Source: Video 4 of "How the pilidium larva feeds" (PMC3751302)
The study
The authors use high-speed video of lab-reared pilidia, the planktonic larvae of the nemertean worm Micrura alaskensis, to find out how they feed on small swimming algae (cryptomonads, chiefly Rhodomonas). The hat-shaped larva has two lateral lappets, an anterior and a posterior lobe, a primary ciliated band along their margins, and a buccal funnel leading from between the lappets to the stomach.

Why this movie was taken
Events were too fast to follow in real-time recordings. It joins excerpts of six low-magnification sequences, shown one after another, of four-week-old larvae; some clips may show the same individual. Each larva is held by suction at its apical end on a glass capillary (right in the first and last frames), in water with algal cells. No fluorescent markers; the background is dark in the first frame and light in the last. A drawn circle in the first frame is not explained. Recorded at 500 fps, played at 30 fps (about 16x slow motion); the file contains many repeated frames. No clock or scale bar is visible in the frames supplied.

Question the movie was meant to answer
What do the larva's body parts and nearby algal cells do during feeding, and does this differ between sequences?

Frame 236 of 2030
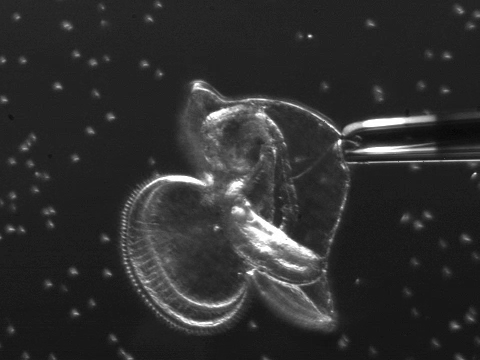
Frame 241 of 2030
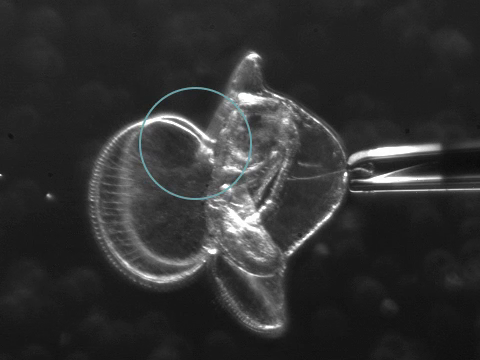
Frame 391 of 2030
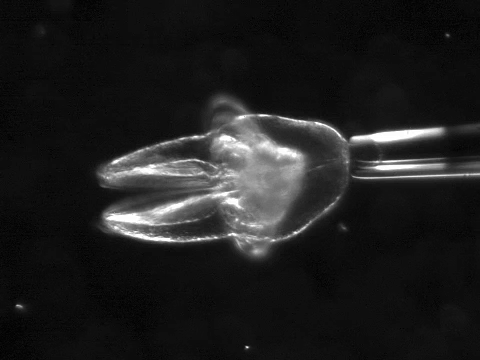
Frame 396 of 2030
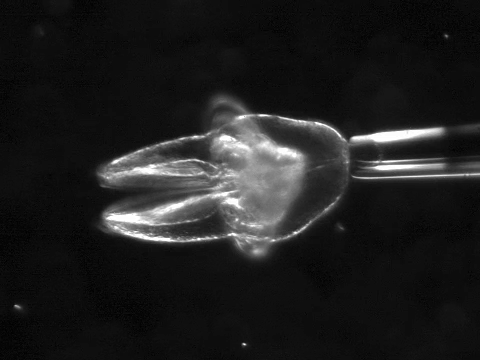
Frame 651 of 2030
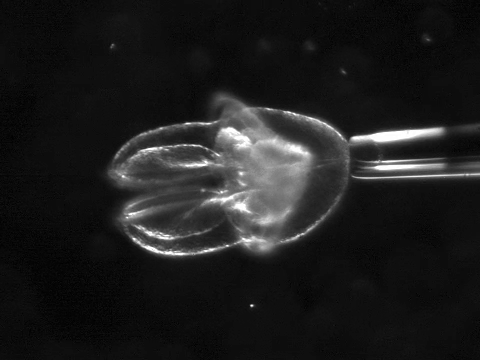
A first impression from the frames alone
Rim cilia become individually visible after captures, suggesting a recurring ciliary pause or posture change. The sixth-sequence note records travelling ciliary waves nearly standing still for about 40 frames after the catch. The contact sheets hint that this recurs. Near the capture site the rim is smooth before the catch and fringed by separate spiky cilia afterwards: by 116-174 in the first sequence (smoother again by 232), by 348 in the second, and by 1678 in the fifth. Cilia that stop or change angle would reduce outflow just when the alga must be drawn back, so a ciliary response may accompany the muscular one. The pause is seen directly only in the sixth sequence. In the others it is inferred from appearance, and a tilted rim entering focus could look the same.

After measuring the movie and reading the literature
Larva's rim cilia stand out after feeding snaps
The cilia on this larva's feeding flaps do look more separate after it snaps up an alga, partly because the flap moves; a brief slowing of their wave could be measured in one of four side-view clips, the moments just after the snap could not be measured, and the paper already reports such a pause.

The decisive test could not be made: no measurement here resolves the rim cilia during the first 100 ms or so after a snap, because the rim then slides faster than the waves travel along it. Focus and tilt were not measured directly, and Videos 6 and 8 gave no independent confirmation.

When a pilidium snaps at an alga, does it also pause the cilia on its lappet rim? By eye, spikes appear near the catch in three of four side-on sequences. By contrast measurement the rise near the catch is clear in only one, sequence 6, and only from about frame 1969, later than the rise further away. It is marginal in sequence 5 and confounded in sequences 1 and 2. In all three dark-field side-on sequences other parts of the rim are already spiky before the catch. So a spiky look is not itself a sign of pausing.

I traced the rim, made kymographs just outside it and removed its sliding using texture inside it. Before catches the wave runs at roughly 10 Hz. From about 120-150 ms after movement starts, most segments of sequences 1 and 5 are near that rate. Some results go the other way. In sequence 1 a segment close to the catch drops from -7.5 to -9 Hz to between -3.5 and +1 Hz by frames 161-237. In sequence 5 the four measurable segments give -4 to +4.5 Hz just after the snap, when rim drift is large. These permit a brief or local pause without showing one. In sequence 6 the wave falls from about 12 Hz to near zero on most of the rim at about frame 1929, recovers by 1953 except nearest the catch, slows again on the near half at about 1965, and is still somewhat slow at 2001. Tracking near the catch was poor at 1941-1961. Sequence 2 could not be judged.

The count is therefore one measured slowing in four side-on sequences, two with most of the rim at its usual rate later on, and one untestable. My preferred reading, that moving and tilting of the rim accounts for much of the spiky look, is inference; a change in ciliary angle is not excluded.

The pause itself is not new. The source paper says the primary band usually diminishes or ceases beating after capture, plots it in Fig 5C, and says beating continues where the cell entered. Arrests are well known in other larvae. What may be left, a stuttering slowing that includes the near half of the rim, rests on one clip: 8%.

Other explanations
(a) Brief arrest after most catches, within the first 100 ms or so: for, the paper says the primary band usually diminishes or ceases (Fig 5C), sequence 6, and the near-zero early values in sequence 5; against, those early values need a slide correction several times larger than the wave rate, so they are not evidence of arrest either. About 35%. (b) A long arrest, up to a second, on the traced rim: against, near-usual rates return on most segments of sequences 1 and 5 by 141-237 and 1653-1745. About 10%. (c) Arrest on the other lappet or out of focus: untested, about 30%, not exclusive. (d) Same rhythm but changed angle or stroke: untested, about 25%. (e) Sequence 6 slowing is residual tracking error: at 1921-1941 inner drift was mostly 0.04-0.2 px per kept frame, about 1-5 Hz, but reached 1.1 px near the catch at 1941-1961. About 25%. (f) Sampling alias: excluded for sequence 6 before the catch, only assumed absent in the other sequences.

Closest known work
PMC3751302 (opened; the source): same phenomenon, pause of the primary band after capture, with a kymograph. Left as new: at most the time course in sequence 6, and slowing on the half of the rim nearer the entry, where the paper says beating continues. PMC7017327 (opened by keyword): review of coordinated ciliary arrests in annelid, mollusc and echinoderm larvae; in the passages read it cites the pilidium's feeding for lappet flexure, not arrest. PMC5531833 (search result only, not opened): spontaneous coordinated arrests in Platynereis larvae.

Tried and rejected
Uncorrected rim kymographs gave jumps of 25-50 Hz and reversals after catches; rejected because the rim slides by several wavelengths. Whole-region spectra of Videos 1 and 6 gave no clean beat peak. High-frequency activity maps of Videos 6 and 8 were dominated by lappet and algal motion. Values of -20 to -60 Hz in sequence 6 at 1865-1893 are treated as unreliable. My first statement that the wave was steady near the catch in sequences 1 and 5 was too broad and is withdrawn.

